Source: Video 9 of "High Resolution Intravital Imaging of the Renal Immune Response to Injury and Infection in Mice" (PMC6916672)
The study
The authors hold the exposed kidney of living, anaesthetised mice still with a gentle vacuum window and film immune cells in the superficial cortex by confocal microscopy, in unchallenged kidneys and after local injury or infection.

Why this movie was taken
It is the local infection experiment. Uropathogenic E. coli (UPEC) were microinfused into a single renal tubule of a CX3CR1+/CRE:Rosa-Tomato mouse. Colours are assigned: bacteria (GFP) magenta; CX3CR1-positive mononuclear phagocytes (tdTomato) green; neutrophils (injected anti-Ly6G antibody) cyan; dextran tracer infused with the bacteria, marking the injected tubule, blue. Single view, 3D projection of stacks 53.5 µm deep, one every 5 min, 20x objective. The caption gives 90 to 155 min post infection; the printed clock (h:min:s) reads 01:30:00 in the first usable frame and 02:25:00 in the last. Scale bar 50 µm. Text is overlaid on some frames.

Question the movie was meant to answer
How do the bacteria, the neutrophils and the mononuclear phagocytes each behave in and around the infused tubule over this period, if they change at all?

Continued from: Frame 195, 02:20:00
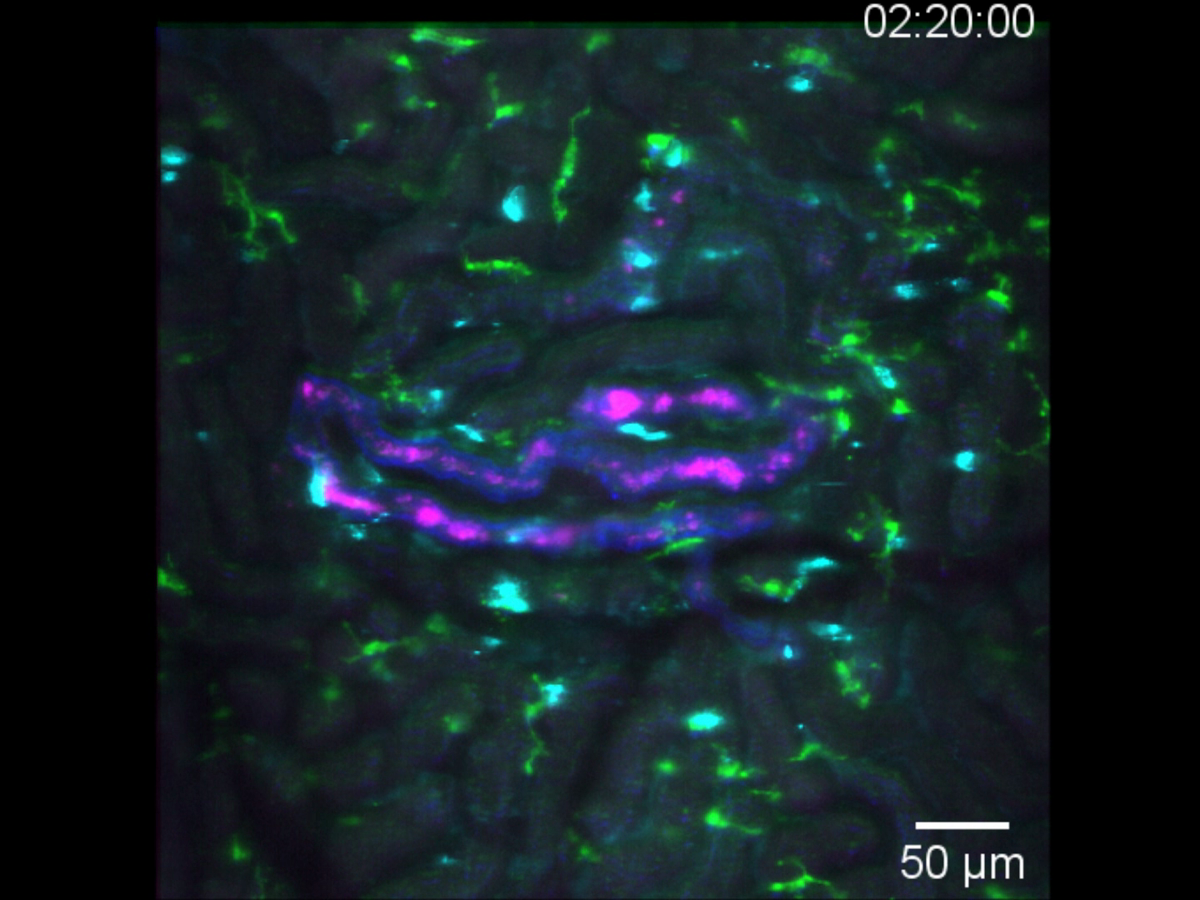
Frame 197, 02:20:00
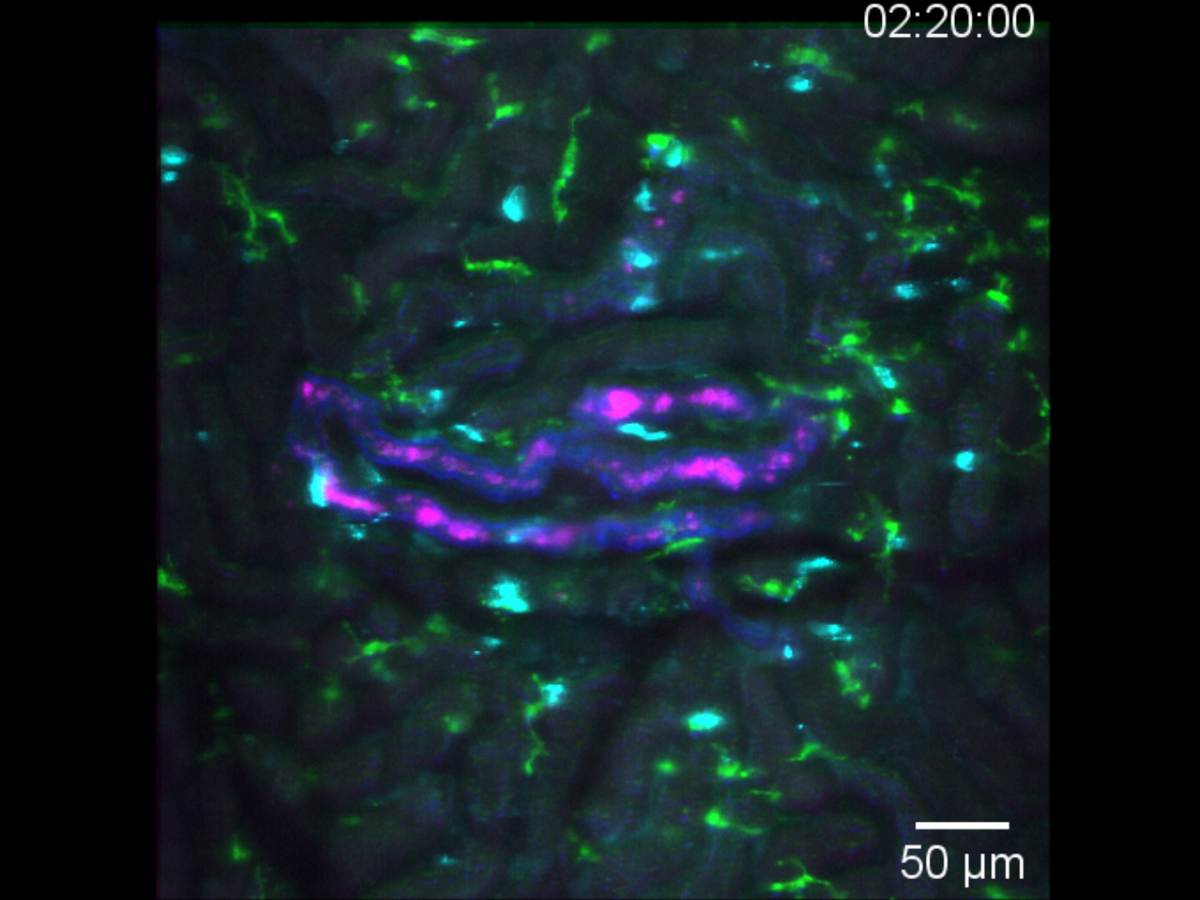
No biological time has passed: the clock still reads 02:20:00 and this is the same stack, so the unchanged cells do not show that neutrophils have arrested or that UPEC have survived any longer.

This moment does show how the tubule separates the two sides. Nearly all the bright UPEC signal lies within the dextran-marked loops, while many of the sharpest neutrophils lie outside them, including the elongated one in the cleft beneath the brightest focus. Bacteria therefore seem largely confined to the tubule, with neutrophils mostly in the surrounding interstitium or capillaries. That barrier could help explain why repeated visits have not stopped the GFP signal rising. The outer bend is the main exception: about a third of its Ly6G area overlaps bright GFP, so some cells there may touch bacteria or have entered, or may simply lie above or below the tubule. The diffuse Ly6G signal over the lower limb is a weaker exception with the same ambiguity.

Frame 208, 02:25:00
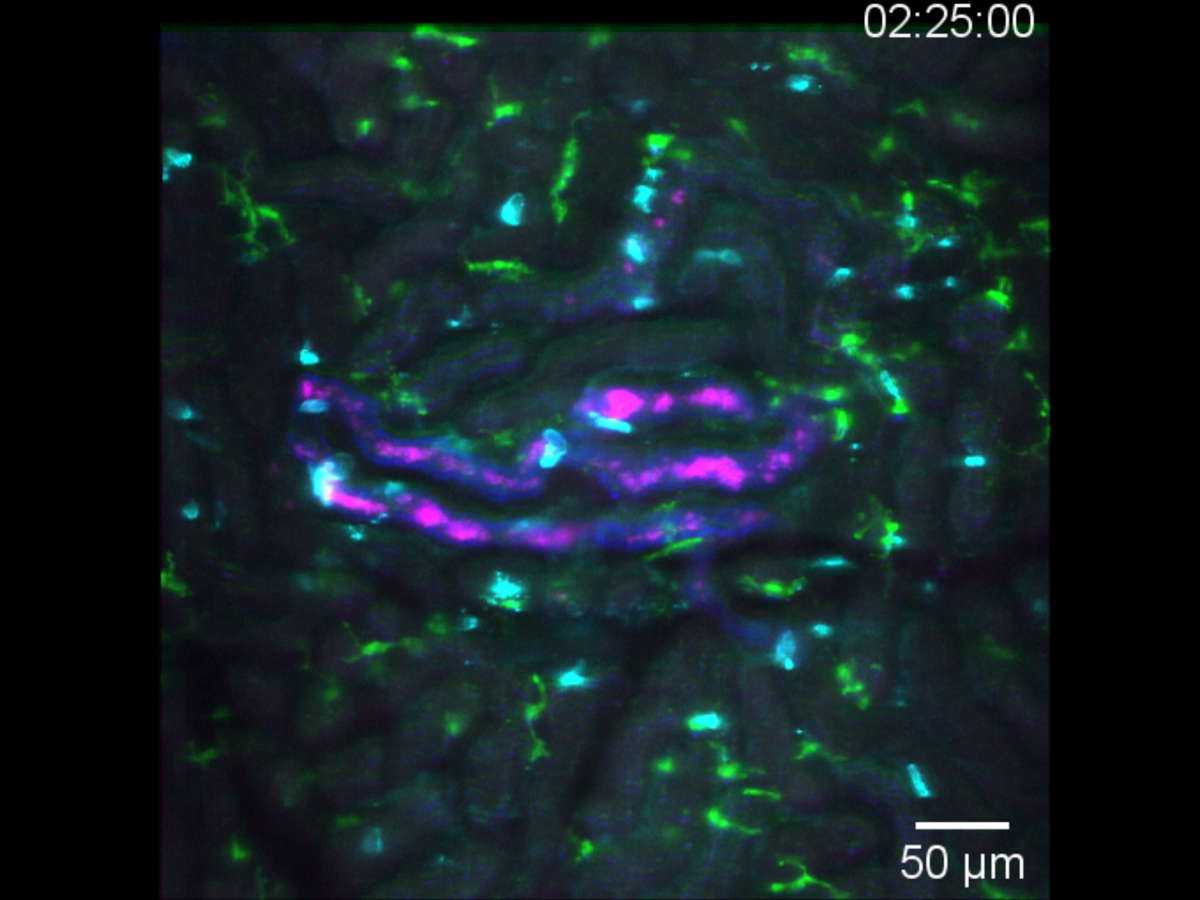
Neutrophils increase again at the infected tubule, their area within 20 µm of the loops up by about half while distant cortex gains less than a fifth, though much of the exposure is still by visits. One appears on the kink of the middle limb, about 45 µm from a neutrophil that has left the upper side of that limb; if it is the same cell, it crawled at about 9 µm/min. Two more appear at the upper corner, and Ly6G signal at the outer bend enlarges over its UPEC focus. The neutrophil beneath the brightest focus slides back along the cleft to roughly its 02:15 place, so it shuttles locally. These routes suggest peritubular capillaries or interstitium, probably with local cues slowing the cells. Ly6G signal over the lower limb fades, so it gives little support for entry into the lumen.

The phagocyte cluster persists into a third stack, favouring a local hold, while its phagocyte falls to about 40% of its earlier tdTomato. Another pair below it separates; one farther from the tubule stays together.

UPEC foci gain about another 16% in bright GFP area, so growth continues despite closer neutrophils. Other phagocyte bodies remain dispersed.

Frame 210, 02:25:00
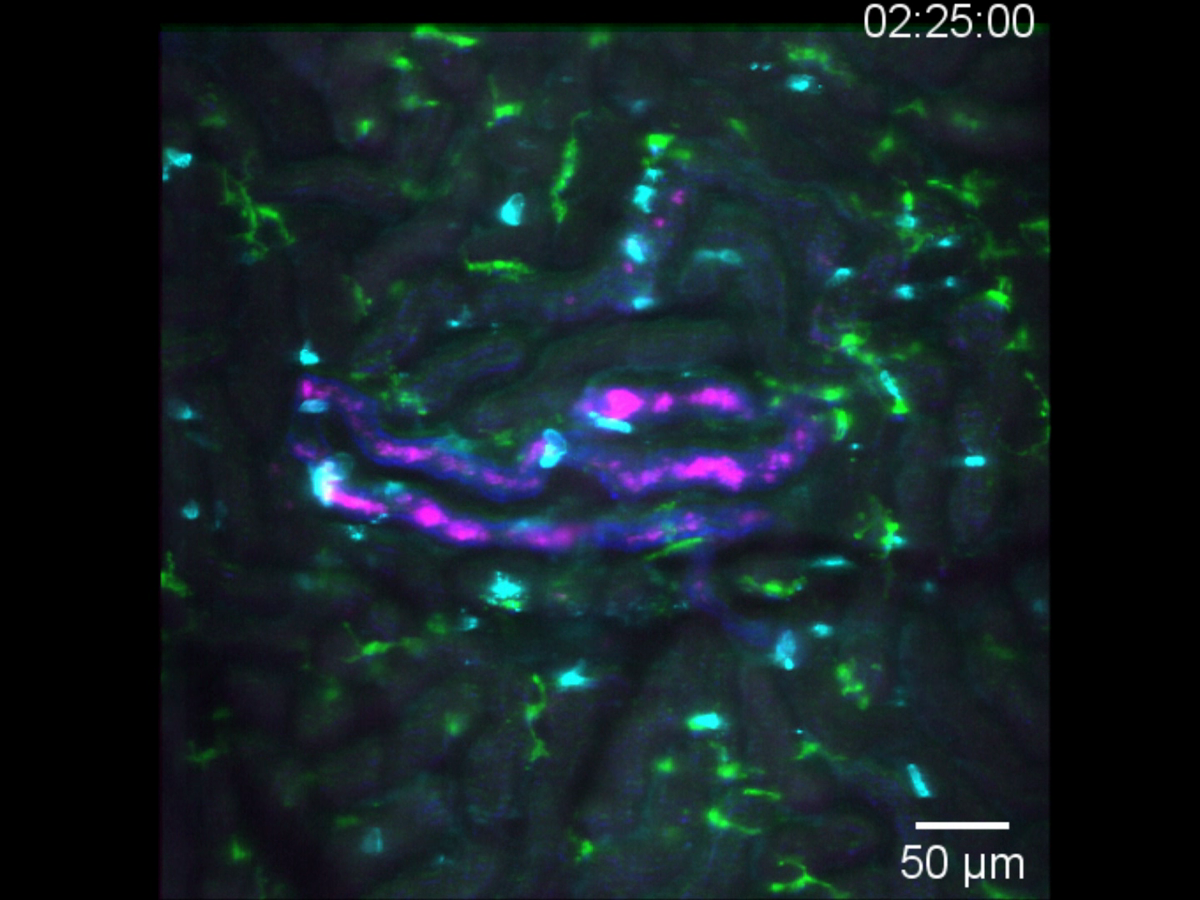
No biological time has passed: the clock still reads 02:25:00 and this is the same stack, so the unchanged cells do not show that neutrophils have settled at the tubule or that UPEC have resisted them any longer.

This moment does show how neutrophils are arranged around the infection. Along the faint dextran-bearing loop, about four Ly6G-positive bodies lie in a file beside the scattered UPEC specks, as expected if they are held in a peritubular capillary or in the narrow interstitium along its wall. At the outer bend, nearly 40% of the Ly6G area overlaps the end of a UPEC focus. This is the best candidate here for contact or uptake, but a neutrophil lying above or below the tubule would look the same. GFP beneath those neutrophils has risen faster than in the other foci, so whatever contact there is has not yet removed the bacteria.

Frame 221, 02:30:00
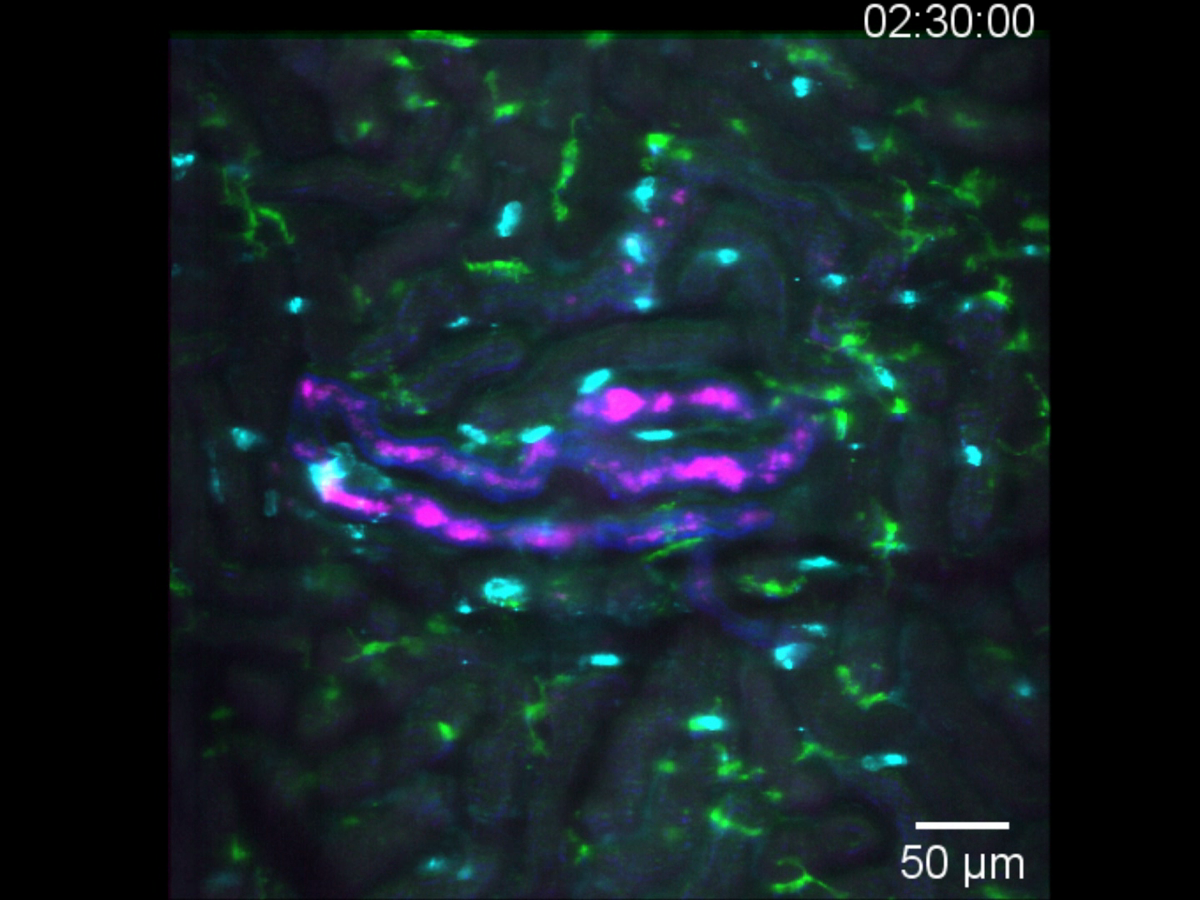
Neutrophils split into two behaviours: most keep travelling, while a few sites hold Ly6G signal from stack to stack. At the upper corner both visitors have left, and single cells appear about 28 and 41 µm away in uninfected tissue, within crawling range. The neutrophil at the middle-limb kink shifts about 12 µm and elongates, another rod-shaped one appears farther along that limb, and neutrophils now lie on both sides of the brightest UPEC focus. Such slender cells running parallel to the tubule suggest passage through peritubular capillaries, although interstitial crawling would give the same shape.

At the outer bend, by contrast, Ly6G signal persists for a sixth stack and sends a thin lobe between the limbs, as if a held neutrophil is spreading or others have joined it, probably through adhesion or chemoattractants near the UPEC. The phagocyte-associated cluster also persists, now rounded, while its phagocyte fades to about a quarter of its earlier signal. Away from the tubule another neutrophil has stayed with its phagocyte since 02:15, so such holds are not confined to the infection.

UPEC bright area rises by about another 16%, and CX3CR1-positive bodies have not converged.

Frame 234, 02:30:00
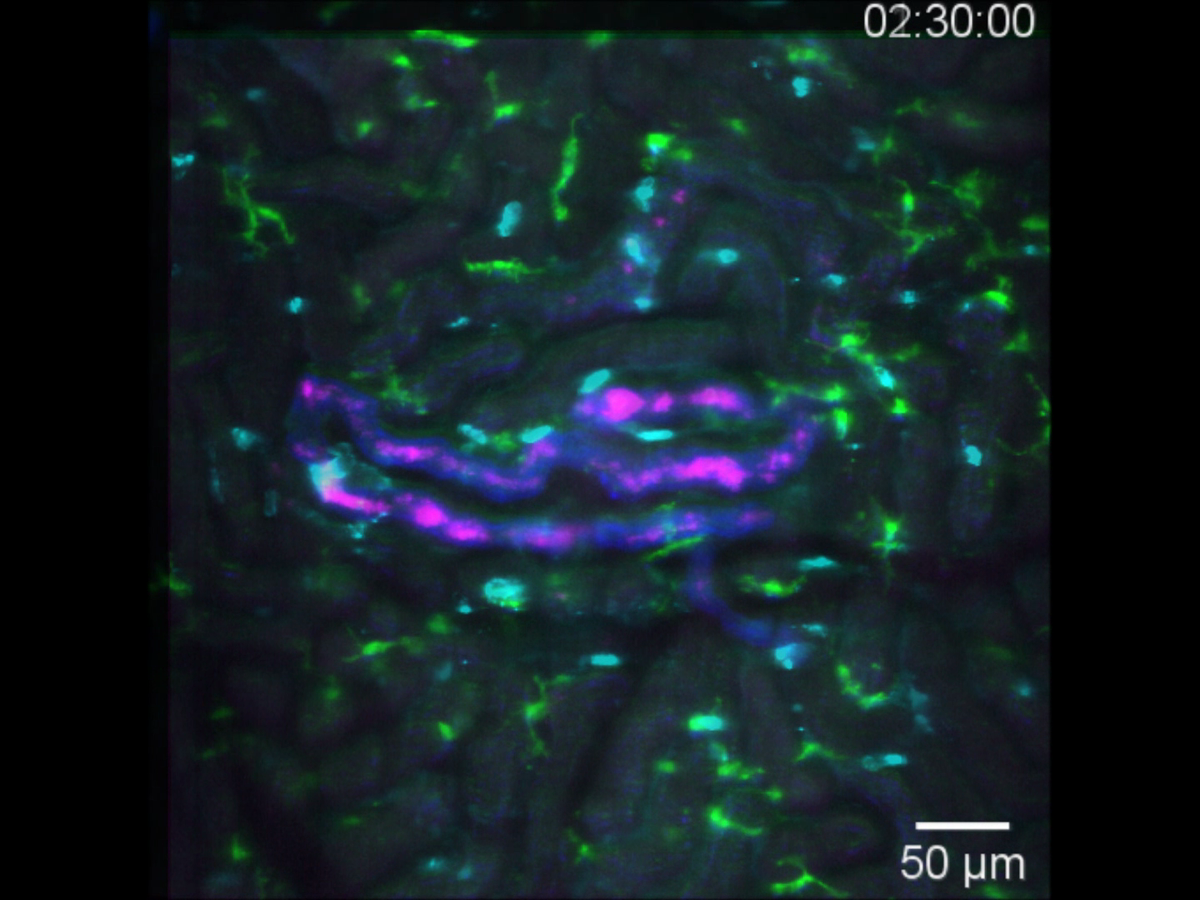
No biological time has passed: the clock still reads 02:30:00, but the image is now a cross-fade, with about 29% of the 90-min stack laid over this one. The faint extra neutrophils in uninfected cortex and the stronger dextran in the side branch come from that earlier stack, so they are neither arrivals nor renewed tubular flow, and the slight fading of neutrophils and UPEC is not loss.

This moment does show that mononuclear phagocytes are not absent from the infected tubule. A CX3CR1-positive body, now weak, lies between the two neutrophils at the middle-limb kink, and a thin, still bright one runs against the lower limb. These are probably residents already in the narrow interstitium, where they could sense epithelial distress or signal to passing neutrophils, but no such exchange is visible. At the outer bend, small Ly6G-positive specks lie just outside the tubule. They have been there since 90 min with almost unchanged area, so they are not fragments shed by the newly held neutrophils.

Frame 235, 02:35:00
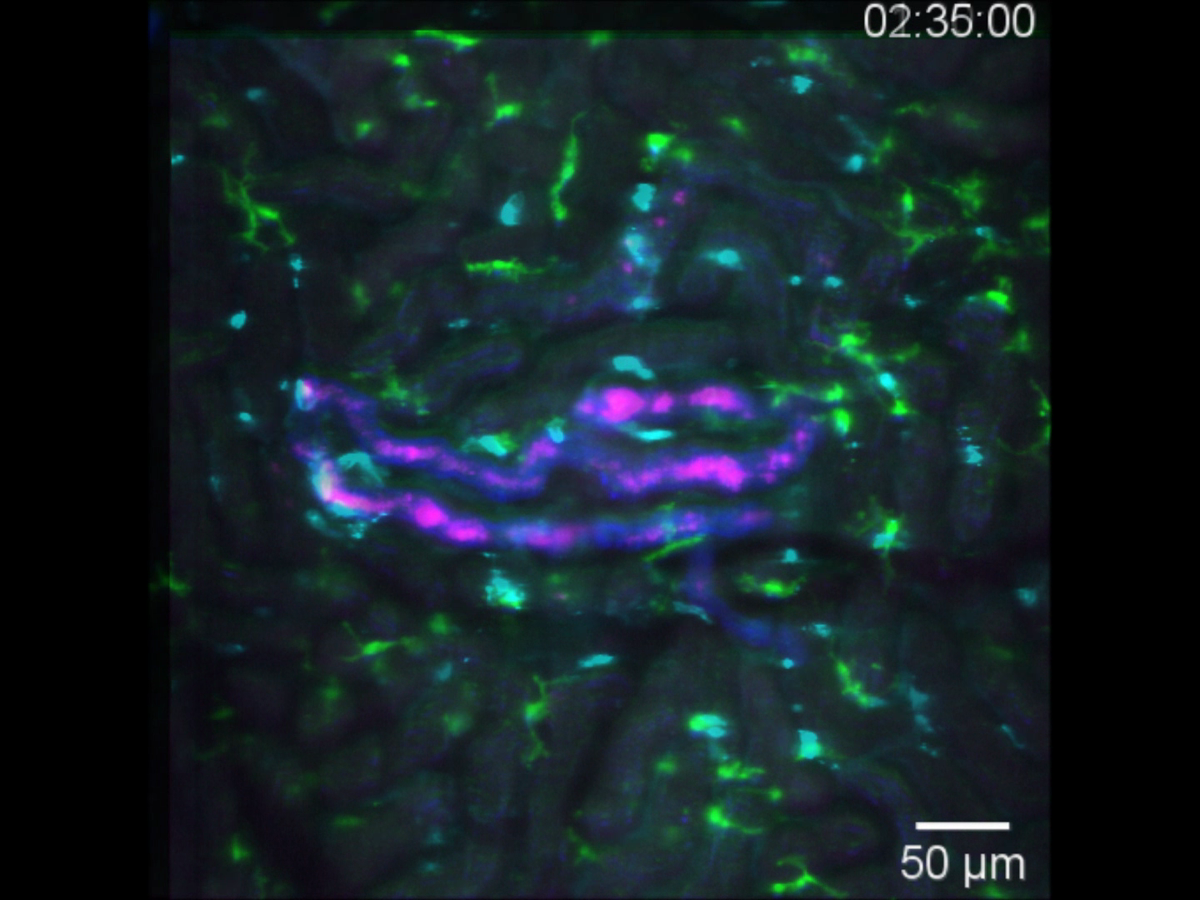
Neutrophils are now massing at the outer bend while traffic along the rest of the infected tubule turns over. This stack appears only blended with about a third of the 90-min one, but with that share removed the Ly6G area at the bend is about 1.6 times its 02:30 value. It resolves into an arched body between the limbs, a strip overlapping the end of the UPEC focus and a patch beneath the wall. This favours several neutrophils, perhaps held by local chemoattractants or adhesion, over one spreading cell. Another overlaps the upper-corner UPEC focus, nearly 50 µm from a site now empty, within crawling range. These overlaps could mean contact or entry, but the projection also allows cells above or below the lumen. Neutrophils are about four times as dense near the loops as in distant cortex, the strongest local build-up so far apart from 02:10.

Elsewhere, the neutrophil above the brightest focus moves about 20 µm away, so nearby UPEC do not hold every visitor.

The phagocyte-associated cluster turns ragged but keeps its area, while its phagocyte is down to about a fifth of its tdTomato, perhaps dying or engulfed. UPEC gain about another 15% in bright area despite the neutrophils.

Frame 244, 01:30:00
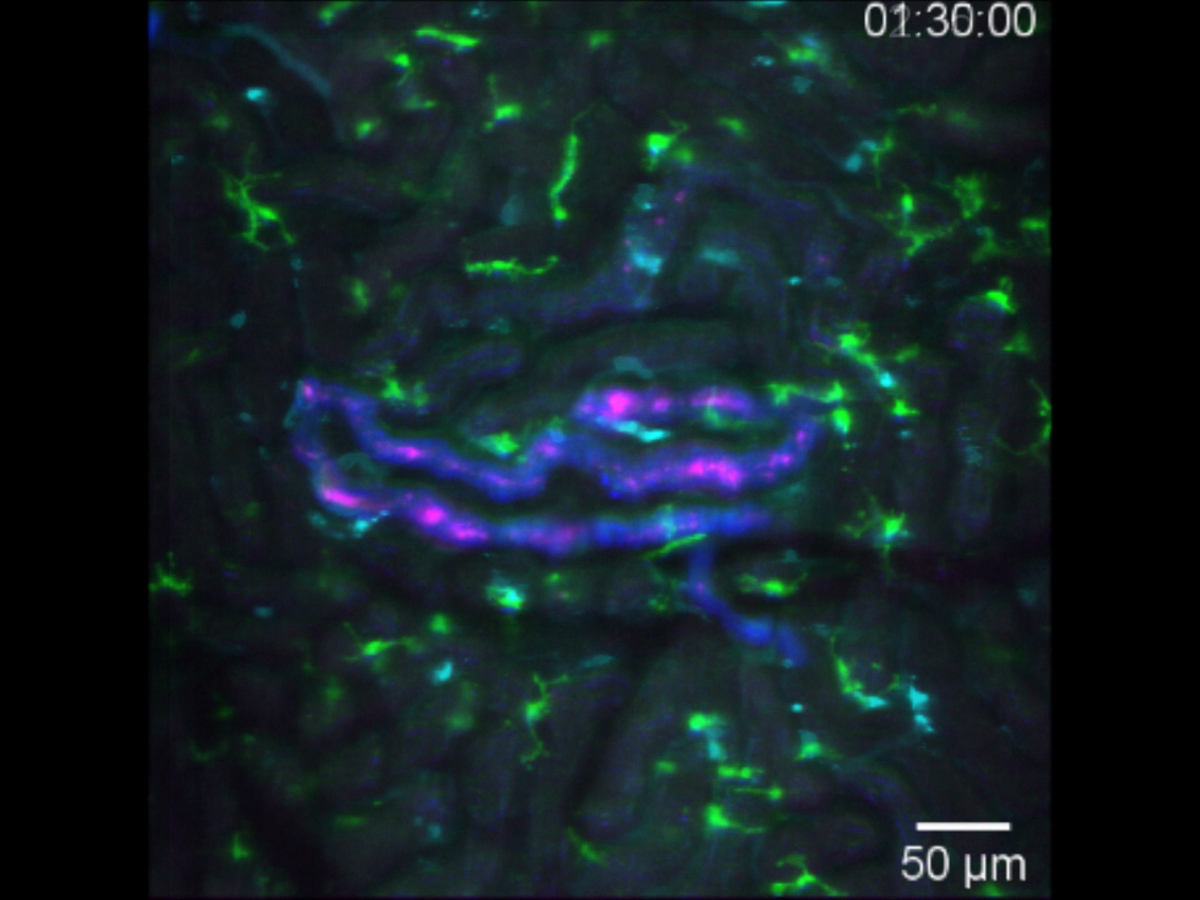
The kidney has not moved forward in time: the movie loops back to 01:30:00, and this image blends the first stack with the last. The fading neutrophils are therefore not leaving, and the stronger dextran is not renewed flow.

The overlap does allow a start-to-end comparison. The arched neutrophil at the outer bend, the corner visitor and much of the phagocyte-associated cluster fade toward the first stack, so they were absent or weaker at 90 min and represent local gain. The cleft below the brightest UPEC focus held a neutrophil at both ends. Neutrophils come and go in uninfected cortex too. Most CX3CR1-positive bodies show no doubled outlines, supporting a sessile network, but several beside the infected limbs are clearly brighter in the first stack, so they were lost or dimmed rather than displaced.

UPEC foci were dimmer and dextran brighter at the start. UPEC probably multiplied in place, to about 3.5 times the bright area. Tracer may have washed out, been processed by the epithelium or bleached with repeated imaging; a change in focal depth is less likely to raise bacteria and lower tracer steadily in every stack.

